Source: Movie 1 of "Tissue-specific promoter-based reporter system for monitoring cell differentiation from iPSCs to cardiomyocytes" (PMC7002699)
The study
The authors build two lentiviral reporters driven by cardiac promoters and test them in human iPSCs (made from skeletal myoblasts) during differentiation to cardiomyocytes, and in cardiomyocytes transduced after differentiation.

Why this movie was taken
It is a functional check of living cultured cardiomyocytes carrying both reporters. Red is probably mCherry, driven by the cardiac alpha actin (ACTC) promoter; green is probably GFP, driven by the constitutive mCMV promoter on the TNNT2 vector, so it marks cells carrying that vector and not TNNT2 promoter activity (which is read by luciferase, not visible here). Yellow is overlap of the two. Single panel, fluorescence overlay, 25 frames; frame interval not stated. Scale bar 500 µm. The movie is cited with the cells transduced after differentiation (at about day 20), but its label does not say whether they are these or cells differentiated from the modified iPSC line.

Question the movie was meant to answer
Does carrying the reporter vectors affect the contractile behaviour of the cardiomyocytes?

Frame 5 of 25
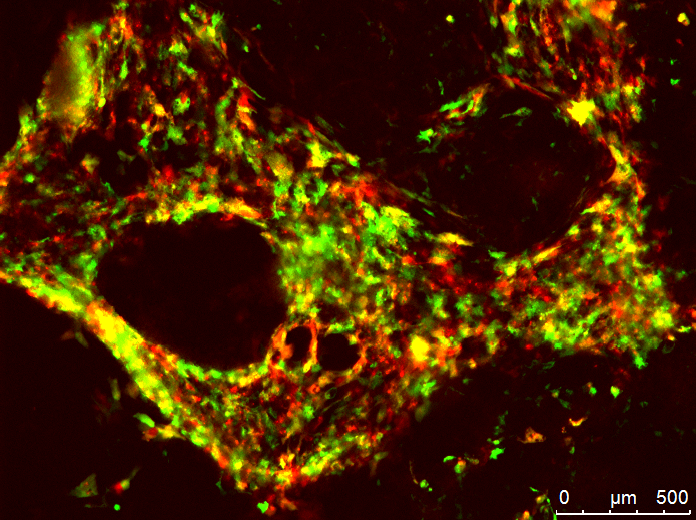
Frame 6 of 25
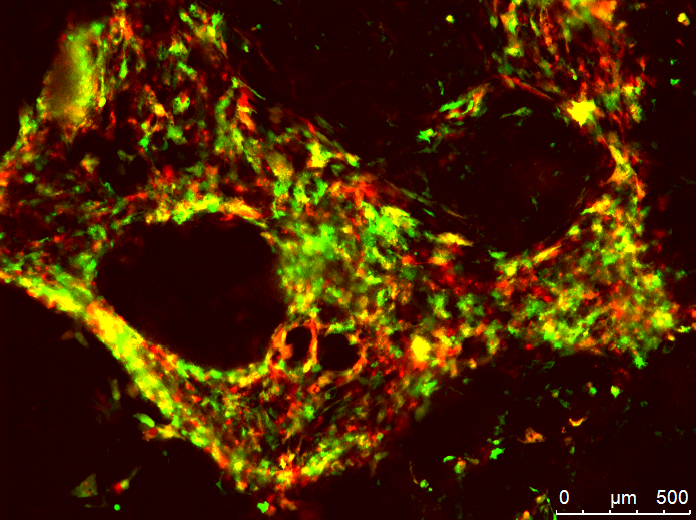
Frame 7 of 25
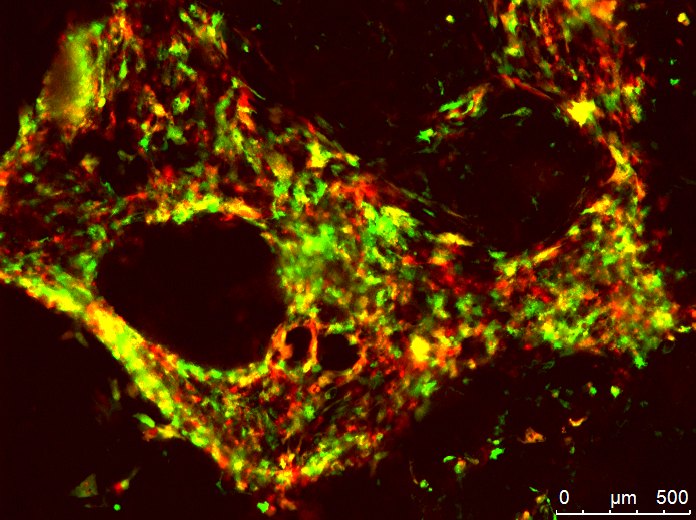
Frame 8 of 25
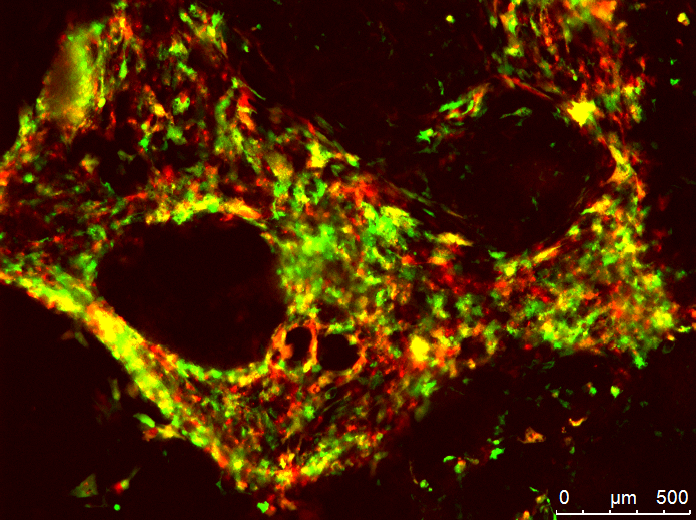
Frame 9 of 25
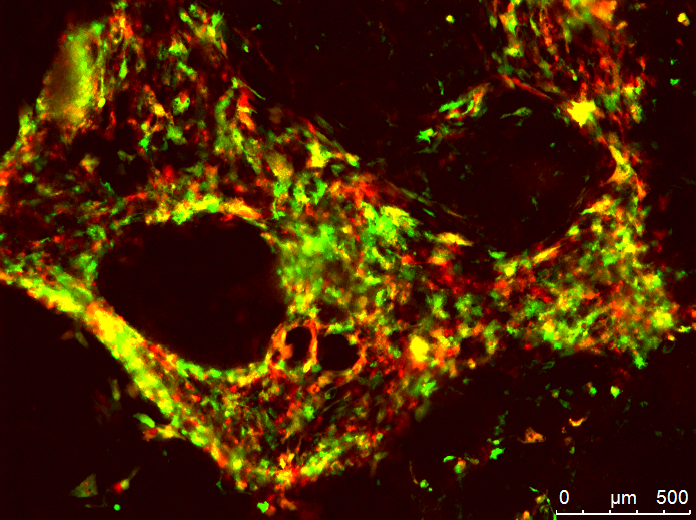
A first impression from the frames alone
Two regions of one connected network contract in alternation. The frames show the bridge drawn 6-9 µm toward the dense tissue while the middle of the cord is within about 1 µm of rest (frames 12, 20). The cord is displaced 3-4 µm while the bridge rests (frames 9, 14, 19, 25). Intermediate frames (7, 8, 22) show the bridge relaxing while the cord is still pulled. In coupled cardiomyocytes a purely electrical delay over about 1 mm is normally short compared with a contraction. A near-complete alternation therefore suggests slow conduction through narrow or poorly coupled tissue, separate pacemakers, or late mechanical displacement by uneven force. The movie cannot choose between these.

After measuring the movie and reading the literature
Two linked heart-cell patches move out of phase
In one filmed sheet of lab-grown human heart cells, tissue on the right and tissue on the left about 1.2 mm away were never caught shortening at the same moment (10 and 9 of 50 single-colour images, 0 together), and the middle of the cord was only ever stretched or still.

The tests that would explain this finding cannot be run here: there is no fast recording, no voltage or calcium signal and no second movie. What follows is from one field of one culture.

The movie shows human iPSC-derived cardiomyocytes in a sheet with large holes. The first reader saw a bridge and a thick cord move in alternation. I measured motion separately in each colour. The two colours of a frame show different beat phases, so they were probably exposed one after the other. In frame 20 the bridge is near rest in red and pulled 7.5 µm in green; in frames 10 and 21 the colours show opposite phases. Overlay frames can therefore mislead, and several named frames hold in green only.

Within single-colour images the alternation is there: the bridge is strongly pulled in 10 of 50, the cord in 11, both in 0. That count alone could be chance (p = 0.09; 3 of 24 time shifts also give zero), and looser cord thresholds give one or two overlaps. The stronger evidence is that the right-side pattern predicts the left-side one even when neighbouring frames are excluded (R2 0.43; 0 of 24 shifts do as well). A second tracking method agrees and debris is still. The upper-left tissue does move 1.7-2.7 µm with the bridge in frames 5-7, so the 'resting' region is the mid-cord.

Displacement is not contraction. The right focus shortens in 10 of 50 images, the lower left in 9, both in 0. The mid-cord never shortens along its axis (0 of 50) and is stretched in all 11 cord-displaced images. The reader's cord is mainly being towed, while tissue at its upper-left end does shorten.

I infer one rhythm with a regional lag, about 60% likely. Shared tension could mimic part of this, and irregular phase steps and three images with top-left motion only leave room for a second pacemaker. The right side probably leads, but this is weak. Published speeds would carry a signal over 1.25 mm in about 6-80 ms. Since the lag in ms is unknown, slow conduction and tug-of-war mechanics cannot be separated.

The paper says only that contraction was not disturbed. Fig. 6A shows this same field, so these are cells transduced after differentiation; the lag cannot be tied to the vectors. Regional delays between motion clusters (PMC8886216) and strong cells stretching weak ones (PMC9299844) are published. What is left is one example and a warning that two-colour overlays of beating tissue mix phases.

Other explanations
1. Mechanical sequence with near-simultaneous activation (stronger right focus and off-frame left tissue shorten first, weaker left tissue when they relax): about 35-40% as main cause of the lag. For: left-low tissue is stretched 0.2-0.9% in all 10 bridge-peak samples before shortening up to 1.05%; regional motion differs despite identical action potentials in PMC9299844. Against: not separable here from delayed activation.

2. Slow conduction through gaps or non-myocytes: about 35% as main cause. For: holes and a patchy culture in Fig. 6A. Against: needs unusually slow conduction over 1.25 mm; no voltage or calcium data.

3. Independent pacemakers: about 15%. Against: cross-prediction, 0 of 24 shifts. For: irregular phase steps, the three top-left-only samples, and that exclusivity counts alone do not exclude chance (p 0.09-0.17).

4. Out-of-frame tissue drives one or both ends: likely contributor; left edge pulled outward up to 7.7 µm.

5. Drift, row-wise exposure or channel offset as whole cause: under 3%. Debris is still, and left tissue at almost the same image rows peaks with the cord phase in later episodes (green 12 -0.5, green 14 -3.3 µm), although in frames 5-7 it already moves 1.7-2.7 µm. Channel offset does explain the mixed frames.

Shares 1 and 2 are causes of the lag and overlap with the main answer.

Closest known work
Nearest: PMC8886216 (opened at passages): beating cultures on video split into motion clusters, with 100-160 ms delays between clusters that vary by beat. Same: regional contraction delay in one culture. Different: it has real timing, which this movie lacks. What is left as new here: only the strain layout in one field (two shortening sites, towed mid-cord around a hole).
PMC9299844 (opened at passages): hiPSC-CM monolayers on rigid surfaces show multiphasic regional motion despite identical action potentials; its model has stronger cells shortening while neighbours are stretched. Same mechanics; here across about 1.25 mm.
PMC7511828 (opened at passages): contraction order need not follow electrical order; a region may be passively stretched; 0.19-0.23 m/s.
PMC4585316 (opened at passages): murine stem-cell-derived strands conduct at 5.5 cm/s.
PMC3123623 (opened at passages): myocytes joined through two fibroblasts conduct at 0.016 m/s.

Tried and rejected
Whole-field drift: rejected (debris). Row-wise exposure as whole cause: rejected, with the frame 5-7 exception stated. Optical-flow error: rejected (known-shift test; block matching). Reading a time course from frame order: rejected, phase jumps both ways. A constant red-to-green phase delay: none seen by eye to fit all frames; not formally fitted. Exclusivity as proof by itself: rejected after check (Fisher 0.09-0.17; 3 of 24 shifts also zero). Mid-cord contraction: rejected, 0 of 50. The whole-cord strain fit found no shortening and missed the upper end. Script failure at a check, rerun at 16.

